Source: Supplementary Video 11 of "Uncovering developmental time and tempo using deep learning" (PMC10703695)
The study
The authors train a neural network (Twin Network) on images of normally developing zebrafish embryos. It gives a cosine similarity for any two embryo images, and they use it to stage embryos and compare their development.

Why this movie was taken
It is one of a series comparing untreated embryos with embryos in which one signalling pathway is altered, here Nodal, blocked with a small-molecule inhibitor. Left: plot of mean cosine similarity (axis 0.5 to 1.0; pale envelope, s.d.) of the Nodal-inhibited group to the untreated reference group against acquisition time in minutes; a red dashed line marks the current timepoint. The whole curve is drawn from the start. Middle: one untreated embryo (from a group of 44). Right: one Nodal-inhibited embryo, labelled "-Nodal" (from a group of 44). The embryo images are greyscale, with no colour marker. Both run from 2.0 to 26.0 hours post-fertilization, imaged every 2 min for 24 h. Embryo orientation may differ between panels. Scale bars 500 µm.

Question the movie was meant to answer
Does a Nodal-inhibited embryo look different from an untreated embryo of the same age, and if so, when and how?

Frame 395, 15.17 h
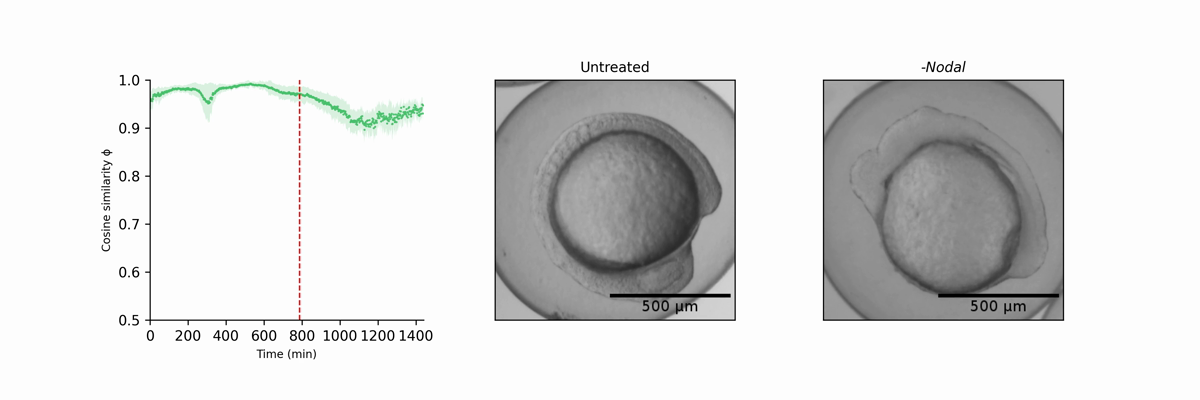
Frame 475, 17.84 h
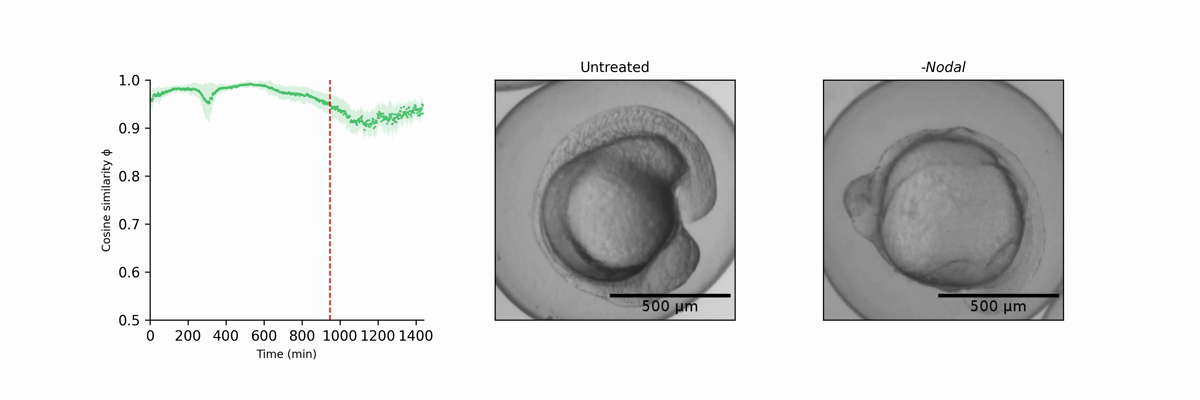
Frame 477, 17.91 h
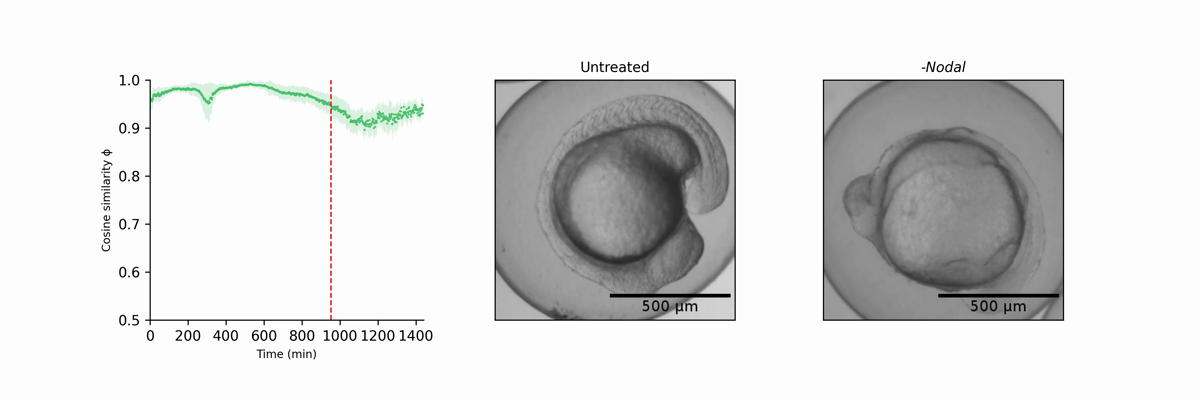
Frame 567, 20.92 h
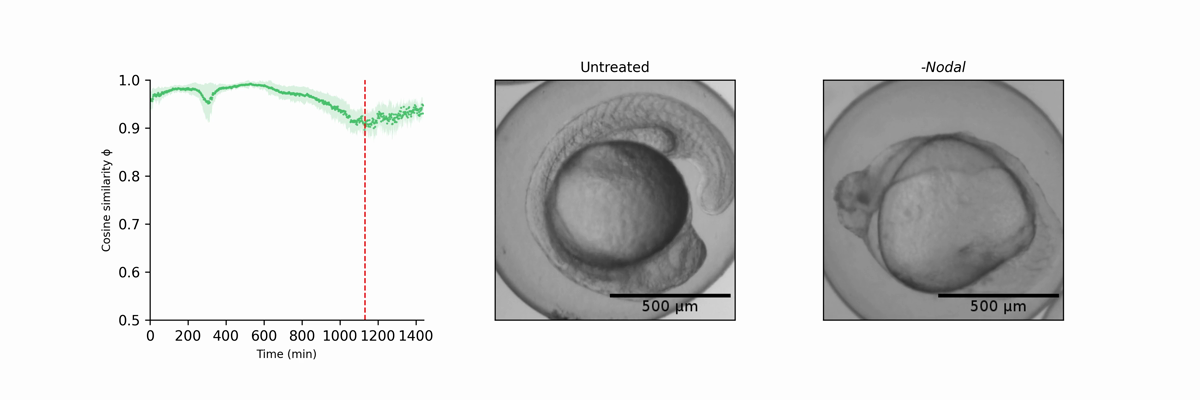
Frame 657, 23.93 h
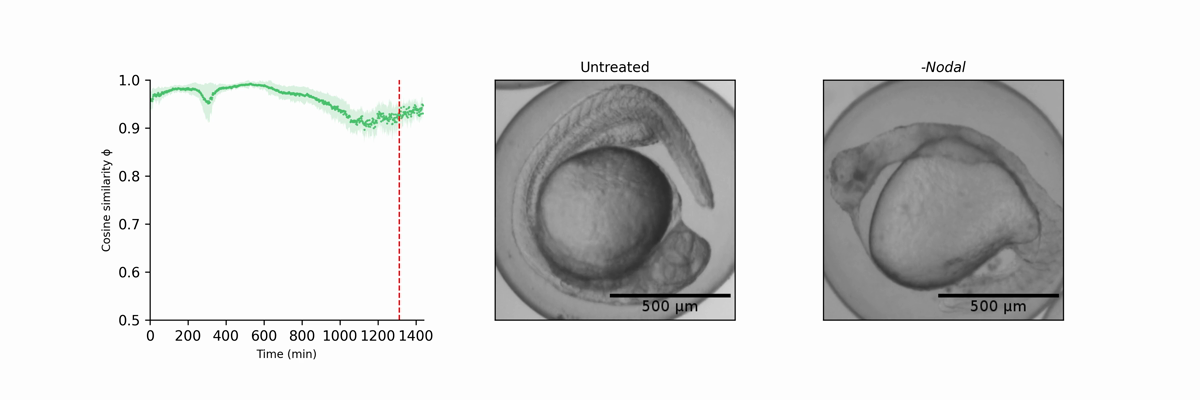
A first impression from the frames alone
Yolk is indented beside the tail bud at 13.6-15.7 h, roughly where the yolk later draws out into a corner without a normal yolk extension. In the frames, the -Nodal tail-end bulge at 13.6-15.7 h lies against a dark, slightly concave patch of yolk. The yolk then looks broadly round until about 18 h, turns angular by 20-21 h, and ends as a tapered corner with a concave underside. Established: the normal yolk extension forms under the posterior trunk during segmentation, as seen in the untreated embryo. Inference: the corner could be an incomplete or misplaced yolk extension, moulded by tail growth, the yolk's own cortex or the surface layer, with little trunk mesoderm needed. That the early dent and the late corner are the same site is a guess, because the bulge moves round the yolk and tilt may change.

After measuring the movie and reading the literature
Tail bud dents yolk; yolk extension stays stunted
In the one zebrafish embryo shown with Nodal signalling blocked, a shallow yolk dent moves round the yolk with the growing tail bud, as in a normal embryo, and hours later the yolk beside the lifting tail is drawn out only into a short corner that resembles a stunted yolk extension.

The claim that the early dent causes or becomes the late yolk corner is untested: with no yolk marker, nothing here follows yolk material, and only one -Nodal embryo is shown (1 of 44).

In that embryo both features are real. From about 12.8 h a dark lens of tissue bulges into the yolk under the posterior bulge. The dent moves from about -36 degrees at 12.9 h to 26-28 degrees near 16 h, and the front of the tail bulge runs ahead of it, from -15 to about 50 degrees. Their angles rise together (r = 0.96, 11 frames to 14.5 h), while the head shifts slightly the other way. This fits a tail-bud imprint carried round by axis elongation. Against it, single steps do not correlate (r = -0.11, including tracker failures), and the dent angle depends on the centre assumed, especially after 14 h.

The corner comes later. A gap opens near 70 degrees from about 18.5 h, and from about 20 h the yolk at -9 to +10 degrees grows outward from about 240 to 340 µm from the centre, with a concave underside. That outline cannot be a round yolk seen at another angle. The dent had crossed this angle about 5 h earlier and moved on. In projection, then, the corner lies on the trunk side of the dent's last position, and the 'same site' guess is not supported.

The dent is not special to Nodal loss. It is clear in a normal embryo at 10:50-12:10 hpf (Video 6), faint in the untreated panel and clear in the -Wnt embryo; three other treated embryos were wrongly oriented or ambiguous. Both normal embryos then form a full extension between trunk and lifting tail, where the -Nodal corner also lies. I therefore read the corner as a stunted yolk extension. That homology is inferred by eye: solidity, the one measure that I tried in both, did not detect the normal extension.

The source paper plots only similarity for this group and neither describes yolk shape nor pictures a -Nodal embryo in the figures opened. The nearest opened paper, PMC2198918, shows that a yolk-layer gene whose domain expands in Nodal mutants is needed for a full extension. Inhibitor treatment is known to remove trunk mesoderm, so a stunted extension is unsurprising. Older papers on extension formation in axis mutants could not be read.

Verdict: observation confirmed in 1 of 1 embryo, interpretation partly supported, mostly ordinary. What remains new is a timed description.

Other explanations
(1) Fixed early dent matures into the corner (first reader's guess). For: final angles are near (about 30 against -9 to +10). Against: dent travels about 60 deg and the corner grows at an angle it has left; a normal embryo has the dent too. 0.1. 
(2) Corner is a rotated view of a round yolk. For: tilt is not measurable and the embryo rolls at about 12.7 h. Against: outline truly concave with a gap between yolk and tail at 22-26 h; no view of a sphere is concave. 0.03. 
(3) Dent is only the shadow of thicker tail tissue. For: transmitted light; arches at 17-19 h may be tissue borders. Against: sharp inward-convex border inside the yolk at 13.9-14.4 h. Part of the darkness surely is tissue. 0.2. 
(4) Yolk or surface-layer constriction shapes the corner. For: literature on yolk-layer Rbp4 and cells between surface and yolk layers. Against: nothing here tests it. 0.4 as contributor. 
(5) Passive pulling as trunk straightens and lifts. For: corner and head lift increase together at 20-26 h. Against: immobilised zebrafish reported to form an extension. 0.3 as contributor. 
(6) General delay or toxicity of the drug rather than Nodal loss. For: no vehicle-control movie among those listed. Against: head, axis and tail continue to develop to 26 h. 0.15.

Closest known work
Nearest opened: PMC2198918 (by passages). Rbp4 in the posterior/ventro-lateral yolk syncytial layer is needed for the yolk extension; knockdown gives a short or absent one; in cyc and oep (Nodal pathway) mutants rbp4 spreads over the whole yolk at 48 hpf. Same: stunted extension, and yolk layer responds to Nodal. Differs: no tail-bud dent, no time-lapse of Nodal-inhibited yolk shape. 
PMC8252481 (by passages): bitterling; cites Virta that immobilised zebrafish form the extension without trunk straightening. No Nodal. 
PMC1851950 (by passages): SB-505124 or SB-431542 at the mid-blastula transition removes head and trunk mesoderm and endoderm and Kupffer's vesicle, with tail somites later; no yolk shape in the passages. 
PMC10250202 (by passages): EmbryoNet, source of the images; -Nodal as cyclopia and lack of mesoderm. 
PMC5745076 and PMC5745085 (by passages): Gdf3/Vg1 maternal mutants resembling Nodal loss; no yolk-extension text found. 
Not available: Lyman Gingerich et al. 2006 (yolk extension in axis mutants), Virta and Cooper 2009/2011; they may contain this. 
LEFT AS NEW: only the timed course in one inhibited embryo, with the dent passing the later corner's angle about 5 h before the corner grows.

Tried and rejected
First-dark-edge radial tracing failed below the yolk after about 17 h. First tail-front tracker failed after frame 373 because of the scale bar and inner edges; the second was checked on overlays and is usable to frame 395 and at 403-411. Solidity rejected as an onset measure: dorsal shadows lower it at 17-20 h in -Nodal, and it misses the visible normal extension. Frozen or repeated frames rejected: differences 0.72-5.14, none zero. Rotated sphere rejected by the concave outline. Dent as a -Nodal-specific feature rejected by the normal embryo in Video 6.

